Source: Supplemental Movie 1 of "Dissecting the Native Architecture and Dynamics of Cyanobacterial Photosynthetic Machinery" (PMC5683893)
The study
The authors fuse eGFP to one photosynthetic complex at a time (photosystem I, photosystem II, cytochrome b6f or ATP synthase) in the rod-shaped cyanobacterium Synechococcus elongatus PCC 7942, and use atomic force and live-cell fluorescence microscopy to examine how the complexes are arranged and how they move.

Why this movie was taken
It is one of four recordings, one per tagged complex, made after cells were exposed to an intense 633-nm laser for 1.5 min. Here photosystem I carries eGFP on its PsaE subunit. Green is eGFP (photosystem I); red is taken to be chlorophyll fluorescence, which marks the thylakoid membranes. It is a single merged confocal view of a small group of live cells, with an optical section of about 2 µm in the paper's confocal imaging. Recording lasted 12 min; frame interval and scale are not given, and no clock is printed. A black wedge at lower left in the last frame is not explained in the paper and is probably an image-processing edge.

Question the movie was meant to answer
Does the distribution of photosystem I, relative to chlorophyll, change over time after red light, and if so how?

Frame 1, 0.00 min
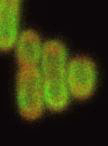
These rod-shaped Synechococcus cells carry out photosynthesis in thylakoids, sheets of membrane that in this species run in layers beneath the cell envelope around a central cytoplasm holding DNA and carboxysomes. Photosystem II and cytochrome b6f pass electrons from water toward photosystem I, which uses light to reduce ferredoxin on its cytoplasmic face, where the tagged PsaE sits. Phycobilisomes absorb 633-nm light well and feed much of it to photosystem II, so the pre-exposure probably pushed electron flow out of balance. Earlier work in this species found that intense red light mobilises photosystem II; this movie asks whether photosystem I also redistributes.

Photosystem I is already uneven. It follows the flanks and curves around one pole of the middle cell, leaving a dimmer interior as expected of peripheral thylakoids, and forms a rich patch on one flank of the left cell. Several poles, and the narrowed midcell of the left rod, probably a division site, are relatively rich in chlorophyll. At room temperature that fluorescence comes mostly from photosystem II, with possible phycobilisome spill-over, so these zones may be poorer in photosystem I. Without a pre-light frame, I cannot say whether the light created this pattern.

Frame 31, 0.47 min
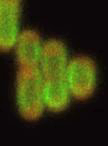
Photosystem I signal is already rising on several flanks while poles tip slightly toward chlorophyll. In the right cell, the flank facing the middle cell gains photosystem I and loses chlorophyll over the half minute, raising their ratio by about a tenth. In the middle cell, the flank facing the left cell brightens into a patch within about 15 s and persists, but the curve around the pole keeps its signal, so the patch did not form by draining it. The left cell's outer-flank patch fades by several per cent. Both poles of the right cell, and the end of the fourth cell beside the left rod, become a few per cent poorer in photosystem I relative to chlorophyll.

The left rod's chlorophyll-rich midcell stays put, which argues against wholesale membrane rearrangement. New synthesis is unlikely in half a minute, since eGFP takes minutes to mature. Lateral movement of existing complexes is possible, although bleaching studies in cyanobacteria find photosystem II nearly immobile under normal conditions (PMC3896814). A tilt or focus change is a simpler cause for any one cell, and without unexposed cells none of this can be attributed to red light.

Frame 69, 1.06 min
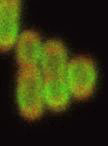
Photosystem I becomes richer along flanks and poorer at poles in several cells at once, so a shared pattern is emerging from the local fluctuations. In the middle cell, the flank facing the right cell gains steadily over about half a minute, by roughly a tenth, until it rivals the patch opposite. The right cell's outer flank gains about as much, and its inner flank keeps the earlier gain. The left rod's outer flank near its pole also grows richer over roughly the last 15 s, recovering the signal its patch had lost.

Over the same time, photosystem I falls relative to chlorophyll around the middle cell's polar curve, at the left rod's near pole and most strongly at the adjoining end of the fourth cell. A general loss of eGFP by bleaching would not enrich flanks, so photosystem I may be shifting away from polar membranes. The changes are only about 5-10%, and complexes are not mixing freely: the left rod's midcell stays chlorophyll-rich. Dense protein packing probably restricts long-range exchange. A small focus change that exposes more edge-on membrane at the flanks could contribute.

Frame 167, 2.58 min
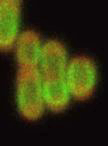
Photosystem I continues to withdraw from cell ends relative to chlorophyll, while its flank signal is held or increased. Around the middle cell's polar curve the ratio of photosystem I to chlorophyll falls by about a tenth in these 90 seconds, mainly because photosystem I signal drops. The left rod's near pole and the adjoining end of the fourth cell decline by a similar amount, and the right cell's far pole slightly. Meanwhile the left rod's flank facing the middle cell and the right cell's outer flank gain. The middle cell's two flanks stay similarly rich, and the left rod's outer-flank gain persists.

The left rod's midcell becomes more chlorophyll-rich, and a weaker zone of this kind deepens near the middle cell's midpoint, although colour compression sharpens its edges. Without visible constriction I would not call the second zone a division site.

Opposite trends at poles and flanks suggest sorting within the thylakoids more than noise or uniform eGFP bleaching. Either photosystem I is being displaced toward the flanks, or photosystem II and phycobilisomes, which dominate the chlorophyll-channel signal, are changing at the poles. A gradual tilt of the cells remains possible.

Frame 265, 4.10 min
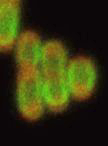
Photosystem I keeps losing ground to chlorophyll at most poles, though more slowly than before. Around the middle cell's polar curve and at the end of the fourth cell the ratio falls another 4-6%, and the middle cell's opposite pole and the right cell's far pole now decline too. The left rod's flank facing the middle cell gains about 8%, as photosystem I signal rises and chlorophyll falls there. The middle cell's flank facing the right cell gives back part of its early gain, so not every flank benefits.

Four minutes is slow for a membrane protein that diffuses freely, which would usually even out over about a micrometre within seconds to tens of seconds. It fits crowded thylakoids in which complexes can be sorted gradually. Earlier work in this species found that photosystem II takes around 8 min to redistribute after intense red light (PMC3896814), so a drift over minutes is plausible for photosystem I too.

The left rod's midcell stays chlorophyll-rich, while the middle cell's midpoint zone has begun to weaken. The left rod's far pole, chlorophyll-rich from the start, changes only slightly.

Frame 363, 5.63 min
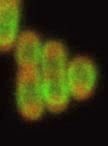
Photosystem I remains biased toward flanks, and the poles still become slightly richer in chlorophyll. The left rod's near pole loses about 5% in the ratio of photosystem I to chlorophyll, while both middle-cell poles and the fourth cell's end lose about 3-4%. The polar curve of the middle cell now has an outer rim dominated by chlorophyll, so photosystem I no longer reaches as far into the cap as chlorophyll does.

The patch where the middle cell touches the left rod looks broader. The middle cell's side has been nearly steady, and the gain is mainly on the left rod's facing flank, so the patch is two adjoining photosystem I-rich flanks whose signals overlap. It need not be a cluster forming in one cell.

The left rod's midcell remains chlorophyll-rich, and its far pole drifts a few per cent further toward chlorophyll. At several poles eGFP has fallen while chlorophyll fluorescence has risen since the start. Bleaching alone would not brighten chlorophyll, and on the flanks the two signals change the other way, so redistribution is a better guess than eGFP loss. A change in phycobilisome coupling or chlorophyll yield could supply part of the polar rise.

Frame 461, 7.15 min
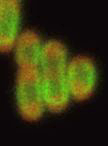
Photosystem I redistribution slows: the poles are now chlorophyll-biased and change by only 1-3% over these 90 seconds. The middle cell's polar curve can look like a continuous U in single frames, including the last, but averaged over neighbouring frames it does not regain photosystem I relative to chlorophyll. The broad patch between the left rod and middle cell holds steady.

The right cell becomes more one-sided. Its inner flank loses about 6% in the ratio of photosystem I to chlorophyll, falling below where it began, while the outer flank, richer since the second minute, gains a little more. Photosystem I may move around that cell's circumference, but a slight roll or tilt would give the same exchange between opposite flanks.

The left rod's midcell and far pole remain chlorophyll-rich without expanding. Slowing after a fast first few minutes is what relaxation toward a new balance would look like, and it fits a process set off before or at the start of imaging. That is a guess, since settling of the sample after the light treatment could follow the same time course.

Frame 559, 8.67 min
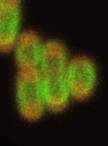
Photosystem I now holds a near-steady distribution, with most poles staying as chlorophyll-biased as they were 90 seconds ago. The middle cell's polar curve wavers between frames but averages no change, and the left rod's near pole, its far pole and the fourth cell's end are also level. The right cell's far pole and the middle cell's opposite pole still slip by 2-3%. The contrast built up in the first minutes has therefore not reversed, which makes it look less like fluctuation around the starting layout.

The exception is the left rod's flank facing the middle cell, which gains about 6% in the ratio of photosystem I to chlorophyll. The neighbouring middle-cell flank barely changes, so a flow of complexes from the middle cell's pole is not needed to explain it. An optical section of about 2 µm probably sums edge-on thylakoids from both cells there, and slight refocusing could enhance that overlap.

The left rod's midcell remains chlorophyll-rich, while the middle cell's midpoint zone continues to lose its chlorophyll bias. The first behaves like a stable region of that cell's membranes, the second like a passing one.

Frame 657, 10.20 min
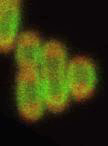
Photosystem I stays depleted relative to chlorophyll at most poles, but the cells no longer move together. The middle cell's polar curve slips by another 3%, while the left rod begins to recover: its near pole and midcell regain about 4%, and its far pole about 2%. The left rod's flank facing the middle cell nevertheless keeps gaining. Different timing in neighbouring cells argues against one focus change shared by the whole field, although a tilt could affect each cell differently.

Compared with the first frames, the middle cell's curve has lost about a quarter of its photosystem I-to-chlorophyll ratio. Photosystem I signal has dropped there and chlorophyll fluorescence has risen. The middle cell's interior has not brightened, so there is no sign that photosystem I fills the central cytoplasm; the complex remains a membrane pattern weighted to the flanks.

Chlorophyll fluorescence can change without photosystems moving. In cyanobacteria the phycobilisomes are much more mobile than the reaction centres (PMC3896814), and state transitions rebalance excitation within minutes. Phycobilisomes are not tagged here, so their share in the polar rise cannot be tested.

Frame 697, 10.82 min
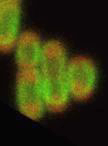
Photosystem I changes little over this half minute and keeps the flank-weighted distribution that developed earlier. In the middle cell, the patch on the flank facing the left rod stays strong and the polar curve remains chlorophyll-biased, wavering only between frames. The left rod's near pole and midcell regain 1-2% more photosystem I relative to chlorophyll, but the midcell is still chlorophyll-rich. Crowded thylakoids probably keep such exchange slow and incomplete.

The left rod is not shrinking or lysing at its far pole: a straight dark edge begins to cut its outer rim at about 10.6 min, while the rest of the rod keeps its shape. That edge is probably from image alignment after the sample drifted, and the pole's balance of signals cannot be judged once the edge crosses it. Sideways drift also makes some drift in focus plausible, which is a reason for caution about small changes.

Any redistribution during the light exposure itself, or below this resolution, would be missed; testing it needs pre-light and unexposed cells.

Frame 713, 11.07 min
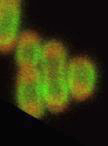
Photosystem I shows no net redistribution over these 15 seconds. In the middle cell, the patch on the flank facing the left rod stays strong and looks more compact at the end, but its sharp inner border follows a compression block, so I would not read this as complexes clustering. The polar curve keeps a mixed photosystem I and chlorophyll signal, still more chlorophyll-biased than in the first minutes, and the left rod's midcell and the visible part of its far pole remain chlorophyll-rich.

Slow movement of large complexes need not limit electron flow. In cyanobacteria generally, plastoquinone moves within the membrane, and plastocyanin or cytochrome c6 carries electrons through the thylakoid lumen to photosystem I. Small carriers can therefore link complexes that shift only slowly, though none is visible here.

The dark edge has advanced slightly across the left rod's far pole without deforming the rest of the cell, which supports drift correction over cell damage.

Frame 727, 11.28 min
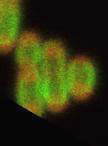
Photosystem I keeps its layout over these 13 seconds, with no net movement between zones. In the middle cell, the patch on the flank facing the left rod spreads along the flank within a few seconds, then looks narrower again at the end. Such quick reversal supports my earlier view that its compact look was not clustering. The polar curve's balance of photosystem I and chlorophyll also wavers, while the left rod's midcell stays chlorophyll-rich.

A stable pattern at this scale says little about finer organisation. In many cyanobacteria photosystem I forms trimers roughly 20 nm across, which can pack into larger arrays. Complexes could turn, swap neighbours or loosen their packing well below what confocal imaging resolves, so red light might alter local associations without shifting these zones. The dark edge cuts slightly further into the left rod's far pole, making that pole unreliable for judging any late change.

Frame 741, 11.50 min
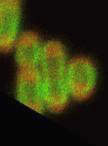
Photosystem I changes little over these 13 seconds. In the middle cell, both flanks remain rich and the patch facing the left rod persists. The polar curve gains photosystem I signal relative to chlorophyll by only 1-2%, close to the frame-to-frame noise, so it stays well below its starting balance. The left rod's midcell stays chlorophyll-rich.

The pattern also bears on the tag. PsaE is a small extrinsic subunit on the cytoplasmic face, and PsaE-eGFP released in quantity would probably spread through the cytoplasm within seconds. The middle cell's interior instead stays dimmer than its flanks and has not brightened as the pole dimmed, which argues against large-scale detachment, so the signal probably still reports photosystem I in the membrane. A small free pool could go unnoticed.

The dark edge now removes more of the left rod's far pole, but its midcell and remaining flanks keep their shape, again fitting drift correction.

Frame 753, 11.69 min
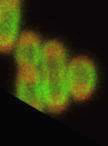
Photosystem I shows no clear redistribution over these 11 seconds. In the middle cell, the patch facing the left rod and the opposite flank stay rich, while the polar curve only wavers in its balance with chlorophyll.

The left rod's chlorophyll-rich midcell may say as much about growth as about light. It was present in the first frame, deepened over the first few minutes and has since returned close to its starting balance, so a zone that predates imaging seems to carry a smaller, reversible change on top. If its slight narrowing is a division site, that zone will become the two daughters' new poles, and several existing poles here have a similar chlorophyll bias. The underlying zoning could be laid down as thylakoids are built and remodelled near poles and septa. This species takes hours to divide, so growth would not explain changes within minutes. That is a guess: the narrowing has not visibly deepened, and fewer edge-on membranes at poles could also lower the photosystem I signal.

The dark edge advances slightly over the left rod's far pole without deforming the visible cell.

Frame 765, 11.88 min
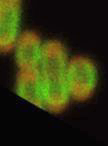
Photosystem I shows no clear change over these 11 seconds. In the middle cell, the patch facing the left rod and the opposite flank stay rich, the polar curve only wavers, and the left rod's midcell remains chlorophyll-rich.

A distribution is not the same as the movement of individual complexes. Every photosystem I carries the same tag, so complexes could swap between regions unseen if each region kept the same share. Nor does the earlier fall at the poles prove that the same complexes travelled to the flanks: signal could be lost at one place and gained at another, or whole patches of membrane could move with their complexes. Bleaching studies in cyanobacteria point to slow exchange, which would fit a shift spread over minutes. Bleaching one pole or flank and watching for recovery would separate these possibilities.

The dark edge removes slightly more of the left rod's far pole, again without deforming the visible cell.

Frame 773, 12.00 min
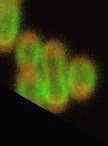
Photosystem I reaches the end of the recording still weighted toward the flanks, with no clear change in these last 7 seconds. In the middle cell, the patch facing the left rod extends along the flank toward the pole, and the left rod's midcell is still chlorophyll-rich.

For photosystem I, then, the movie's answer is a modest, gradual redistribution relative to chlorophyll. The middle cell's polar curve ends about a quarter lower in its photosystem I-to-chlorophyll ratio than at the start, and five other poles reached lows some 13-28% below the start, most of the change coming in the first four to six minutes. Some have since recovered slightly. Flanks, especially the left rod's side facing the middle cell, became richer. Photosystem I thus draws back from the cell ends while chlorophyll fluorescence there rises, without filling the middle cell's interior. Both signals persist overall, so there is no sign of gross pigment loss or thylakoid collapse.

Red light may have loosened photosystem I from polar membranes, but a gradual tilt or changed chlorophyll yield could contribute, and no unexposed cells are shown.

The dark edge now reaches the rim of the middle cell's pole, so late changes there are less reliable.

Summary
Photosystem I, tagged on PsaE, uses light to pass electrons from plastocyanin or cytochrome c6 to ferredoxin, within thylakoids layered beneath the cell envelope. At 0.00 min it is already uneven: rich along the flanks and around one pole of the middle cell, poorer relative to chlorophyll at several poles and the left rod's midcell. Over the next minutes it draws back from cell ends. Around the middle cell's polar curve its ratio to chlorophyll falls about 20% by 4.10 min and 25% by 10.20 min; the left rod's near pole, the fourth cell's adjoining end, the middle cell's other pole and both right-cell poles follow. Photosystem I signal falls at these poles while chlorophyll fluorescence rises.

The left rod's flank facing the middle cell shows the reverse and gains steadily. The change is fastest before about 4 min, then slows, with partial recovery at some poles late on. Crowded membranes probably set this slow pace. From about 10.6 min an advancing dark edge, probably an alignment artefact, hides the left rod's far pole.

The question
Mostly answered. Photosystem I distribution changes modestly but persistently relative to chlorophyll: its profile draws inward from the cell ends, while chlorophyll becomes more concentrated there (compare 0.00 with 4.10 and 10.20 min). The shift favours flanks; eGFP does not retreat from the free flanks or brighten the middle cell's interior. The left rod's far pole, already chlorophyll-rich, changes little. The opposite trends of the two signals cannot come from eGFP bleaching alone, and simple blurring or sideways drift would not produce them. A gradual tilt, or altered chlorophyll fluorescence, could still contribute. Without pre-light frames and unexposed cells, this movie cannot attribute the change to red light. A companion recording whose tag is not stated also shows poles brightening in chlorophyll, so that part may not be special to photosystem I.

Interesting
1. Poles in all four cells lose photosystem I relative to chlorophyll over minutes. In earlier work on this species, photosystem II needed around 8 min to redistribute after intense red light (PMC3896814), so both photosystems may respond on a similar timescale. The change is clear, its cause uncertain. Z-stacks with separate channels, in exposed and unexposed cells, would test this.

2. The left rod's narrowed midcell is chlorophyll-rich throughout; the bias deepens by 2.58 min, then returns nearly to its starting level by 12.00 min. Thylakoids near division sites may be poorer in photosystem I, and daughters may inherit that bias at new poles. The zone is convincing; the link to division is a guess. Following cells through division with a labelled FtsZ, and checking membrane structure by electron microscopy, would test it.

3. The largest lasting flank gain lies where the left and middle cells touch, mainly on the left rod's side: its ratio of photosystem I to chlorophyll rises by nearly half. Overlapping signal from two envelopes explains the patch's brightness, but not its growth so easily. Uneven shading, a slow tilt or a contact effect is possible, with low confidence. Imaging isolated and touching cells at higher resolution would distinguish them.

